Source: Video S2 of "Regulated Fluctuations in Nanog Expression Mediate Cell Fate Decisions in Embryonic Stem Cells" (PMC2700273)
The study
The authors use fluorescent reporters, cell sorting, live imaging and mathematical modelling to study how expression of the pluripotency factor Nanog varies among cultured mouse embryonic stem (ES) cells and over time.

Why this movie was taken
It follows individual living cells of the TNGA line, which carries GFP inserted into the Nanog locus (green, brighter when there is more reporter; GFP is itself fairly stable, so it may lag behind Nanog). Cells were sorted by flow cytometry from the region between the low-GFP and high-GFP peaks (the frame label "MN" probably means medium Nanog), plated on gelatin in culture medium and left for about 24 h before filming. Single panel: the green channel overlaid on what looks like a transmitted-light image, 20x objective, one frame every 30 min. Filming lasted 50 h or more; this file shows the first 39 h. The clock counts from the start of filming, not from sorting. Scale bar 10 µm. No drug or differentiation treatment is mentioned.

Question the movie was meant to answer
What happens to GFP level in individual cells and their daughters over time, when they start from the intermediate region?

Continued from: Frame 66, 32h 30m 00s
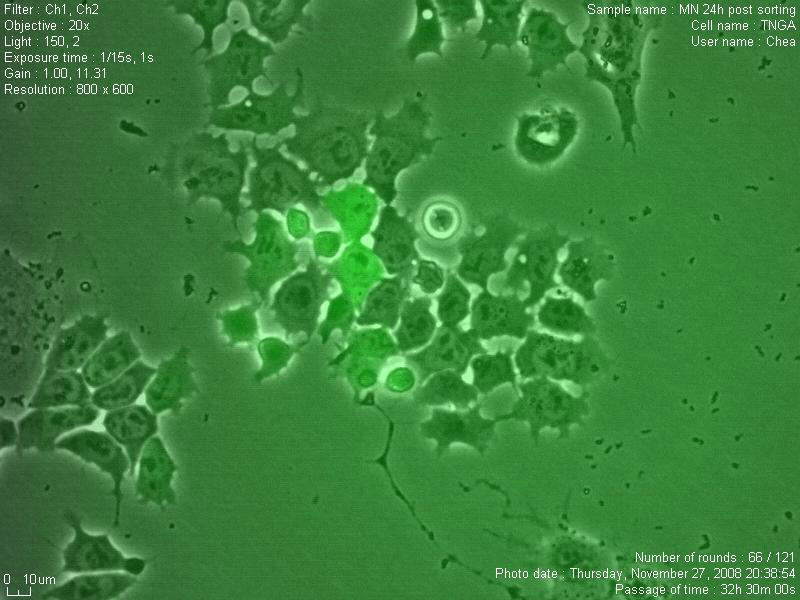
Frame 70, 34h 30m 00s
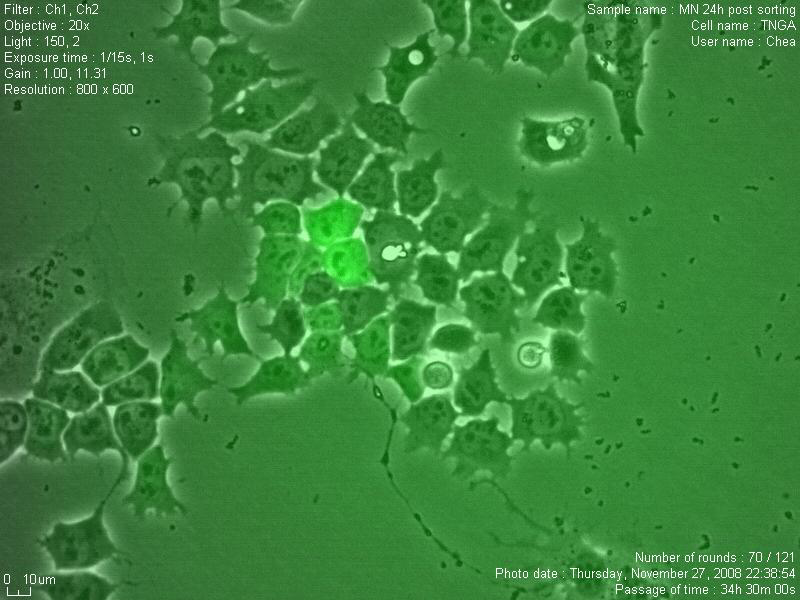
The low-GFP lineages keep cycling while the GFP-positive family splits: most of it fades toward an intermediate level and one pair brightens further. The low cell enclosed by positive neighbours rounds at 33 h 30 min, and two dark daughters lie there by 34 h, about 13 h after its birth: a whole cycle beside positive cells without visible reactivation. The sphere at the colony's upper edge has also divided, and two lower cells round by 34 h, each probably leaving one raised and one flatter daughter by 34 h 30 min.

The recent GFP-positive daughters flatten and become modest, some barely above low cells, as expected if old GFP has been shared out without enough new synthesis. The brightest pair, still flat and undivided about 20 h after birth, instead gains signal and now averages more than three times its relatives. Its two sisters are almost equal, so the high level is a shared property of this branch, and accumulation over such a long interphase needs an active locus. The two outlying daughters have almost equal GFP content; the more spread one looks dimmer, so they give no clear sign of sister divergence.

The crumpled low cell was dying: it fragments by 33 h, and a refractile remnant then persists within a low neighbour's outline, perhaps engulfed, though it could lie on top.

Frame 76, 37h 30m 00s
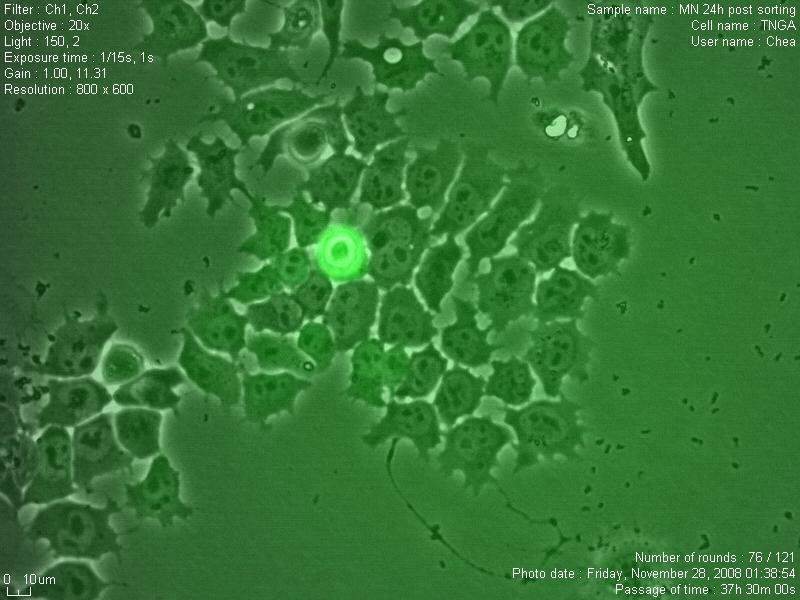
The brightest GFP cells keep accumulating reporter until they finally leave their very long interphase, about 23 h after birth. Between 34 h 30 min and 36 h 30 min they are still flat and separate, yet their summed GFP rises by roughly a sixth, so the Nanog locus is probably still active in both. They then overlap as one rounds at 37 h; by 37 h 30 min only one bright, ringed sphere is distinguishable. One cell may be entering mitosis over its sister, although fusion or loss of a sister cannot be excluded. The sphere's own glare adds no evidence, because rounding and overlap thicken the signal.

Beside them, a modest GFP cell, their cousin, rounds by 36 h, about 20 h after birth, and is followed by compact, modest cells, probably its daughters, while most of the GFP lineage stays intermediate. A low cell contracts at 36 h 30 min and becomes two dark, spiky daughters by 37 h.

The refractile remnant loses its brightness and shrinks to a dark-rimmed granule by 36 h, still within its low host's outline. By 37 h 30 min a dark body lies on the other side of the host instead, possibly the same granule moved. Compaction after engulfment is plausible, but complete digestion is not shown. The isolated vacuolated cell collapses, probably dying. A low cell stays rounded for two hours: slow mitosis or early death.

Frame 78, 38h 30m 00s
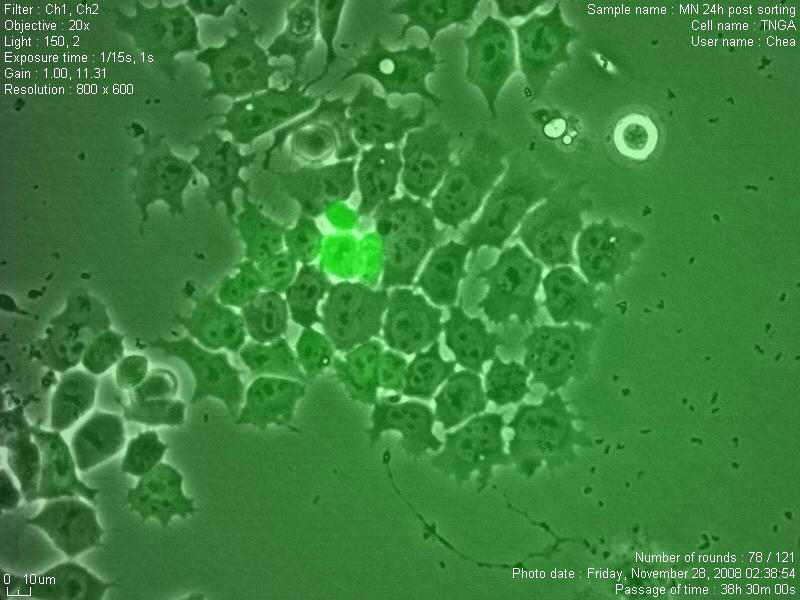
The first of the two brightest sisters has now divided after its long interphase, and every visible product keeps a strong reporter. By 38 h the single sphere gives way to a small ringed cell above a lobed mass, and by 38 h 30 min there are three compact bright cells. Two carry similar, small shares of GFP; the third carries nearly three times as much and holds a dark central clump that is probably condensed chromosomes. The simplest reading is that one sister rounded over the other and divided, giving two daughters beside their undivided aunt, which is now entering mitosis herself. Their combined GFP matches that of the flat pair before rounding, so loss of a sister is unlikely, and so unequal a split argues against a three-way division after fusion. All three still contrast with the modest GFP lineage, supporting separate reporter levels among related cells.

In the low colony beside them, the rounded cell is replaced by several smaller dark cells, probably after at least one division, though rearrangement hides parentage. A dark granule, probably the dead cell's remnant, remains at the edge of its low host. Above the main colony, an elongated, granular low cell vanishes as a large refractile sphere appears near its former tip. It has probably rounded for mitosis, but detachment before death is possible.

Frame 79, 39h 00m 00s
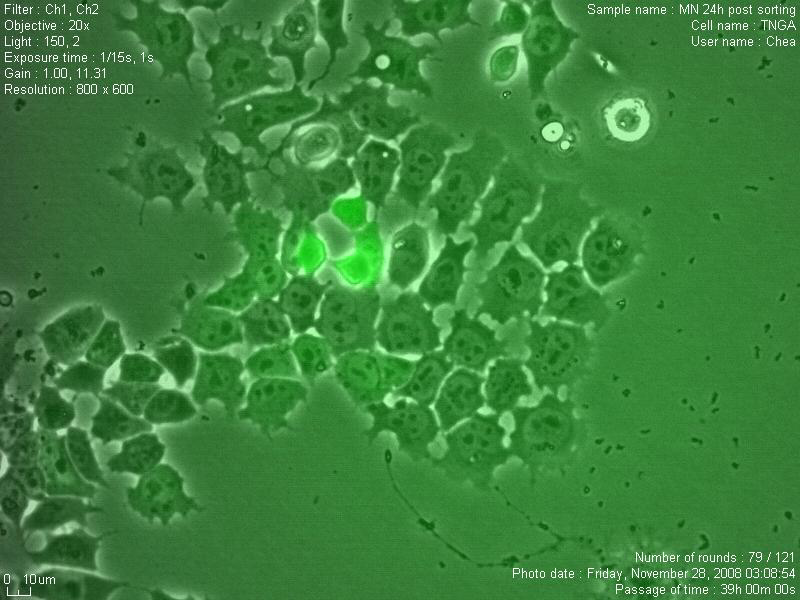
The second of the brightest sisters appears to divide within the last half hour, completing the round without loss of reporter. The compact cell with the dark clump is gone. One strong body has moved outward and another now forms the lower lobe of a two-part mass, whose other part is a flat, nucleated cell. The lobed mass therefore probably holds two cells. Its GFP, less the share its flat part carried half an hour ago, about equals that of the outward body, as expected of two new daughters. With the cell spreading along the upper edge, that makes four strong cells, two from each sister. Modest relatives nearby stay modest, so the difference in level survives this division, at least at the reporter.

In the adjoining low colony, the crowded rounded cells become about four flat, polygonal dark cells, supporting recent division, and spread into contact with the main colony, probably sealing through cadherins. Its merger adds low cells by recruitment rather than by switching.

The large low cell beside the bright group draws in, perhaps for mitosis, and shows a refractile granule within its outline, so the dead cell's remnant has probably not been fully digested. Above the colony, a spread cell gives way to a teardrop and another compact cell, probably daughters. Low cells show almost no GFP even when round, so these carry a weak but real reporter. The large refractile sphere has produced no daughters, leaving mitosis or death unresolved.

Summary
Mouse ES cells vary in Nanog expression while they self-renew. In TNGA cells, stable GFP reports Nanog-locus activity and passes to daughters at division, so loss of expression appears late; it shows no measurable decay over 6 h when synthesis is blocked [PMC3602340]. At 0 h, the central colony already contained three GFP-positive and four low-GFP cells. A positive cell had divided by 1 h, giving four of each.

Both classes kept cycling: low cells divided mainly around 9 h, 21 h and after 31 h, positive cells around 14–16 h and from 29 h 30 min on. Mitotic cells brightened through rounding and dimmed as daughters spread. All positive cells passed similar levels to their daughters in the first full round. From about 19 h the family then diverged. One pair of sisters kept accumulating GFP through a 23 h interphase, more than tripling its total, and by 39 h had probably given four strong cells. The other positive cells stopped gaining and faded toward intermediate levels, first without dividing and then through division. Low cells proliferated and spread into a sheet, joined by neighbouring low cells, and dominated by 39 h.

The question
The movie answers this partly. GFP level is inherited over one or more cycles but is not fixed. Low lineages in the colony stayed low through two to three rounds, with no clear low-to-high switch. The paper's companion movie of cells sorted as low, filmed the same way, does show strong gains within 24 h, so such a switch should have been detectable. Positive lineages started level and then split: relative to the other positive cells, the brightest pair was about 1.2 times as bright at 16 h 30 min, 2 times at 26 h and over 4 times at 36 h 30 min. Sisters stayed alike; cousins diverged. Intermediate sorting therefore did not yield a uniformly intermediate population, but the cells had already diverged at 0 h, so that step was missed. A few weakly positive cells above the colony show that the classes are not all-or-none. Few founders, cell thickness, unknown display scaling and GFP stability limit the conclusion, and fading does not prove Nanog shutdown.

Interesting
First, low lineages cycled in about 12–13 h, whereas the second positive cycle lasted about 14–23 h, longest in the brightest pair. Nanog state might affect cycle length, or light stress might slow GFP-bearing cells; a long interphase also gives more time to accumulate GFP. The delay is clear, its cause uncertain. Tracking many lineages with a cell-cycle reporter, at varied light doses and with a constitutive-GFP control, would test this.

Second, reporter level follows ancestry. The two brightest sisters rose together while their cousins beside them faded, so the bias may have been set in their mother or just after her division. A positive cell that left at about 18 h faded in step with the sister that stayed, and an enclosed low cell stayed dark among positive neighbours. Lineage memory, perhaps through chromatin, may outweigh contact. I am moderately confident for these few cells. Mixed cultures of marked, sorted cells with a destabilised Nanog reporter could test it.

Third, a dying cell's remnant stayed within a low neighbour's outline, shrank and lost its refractility, and a granule was still there at 39 h. ES cells may engulf dead siblings but digest them slowly. Confidence is low, since it could have lain on top. Membrane and lysosome dyes with confocal imaging would decide.

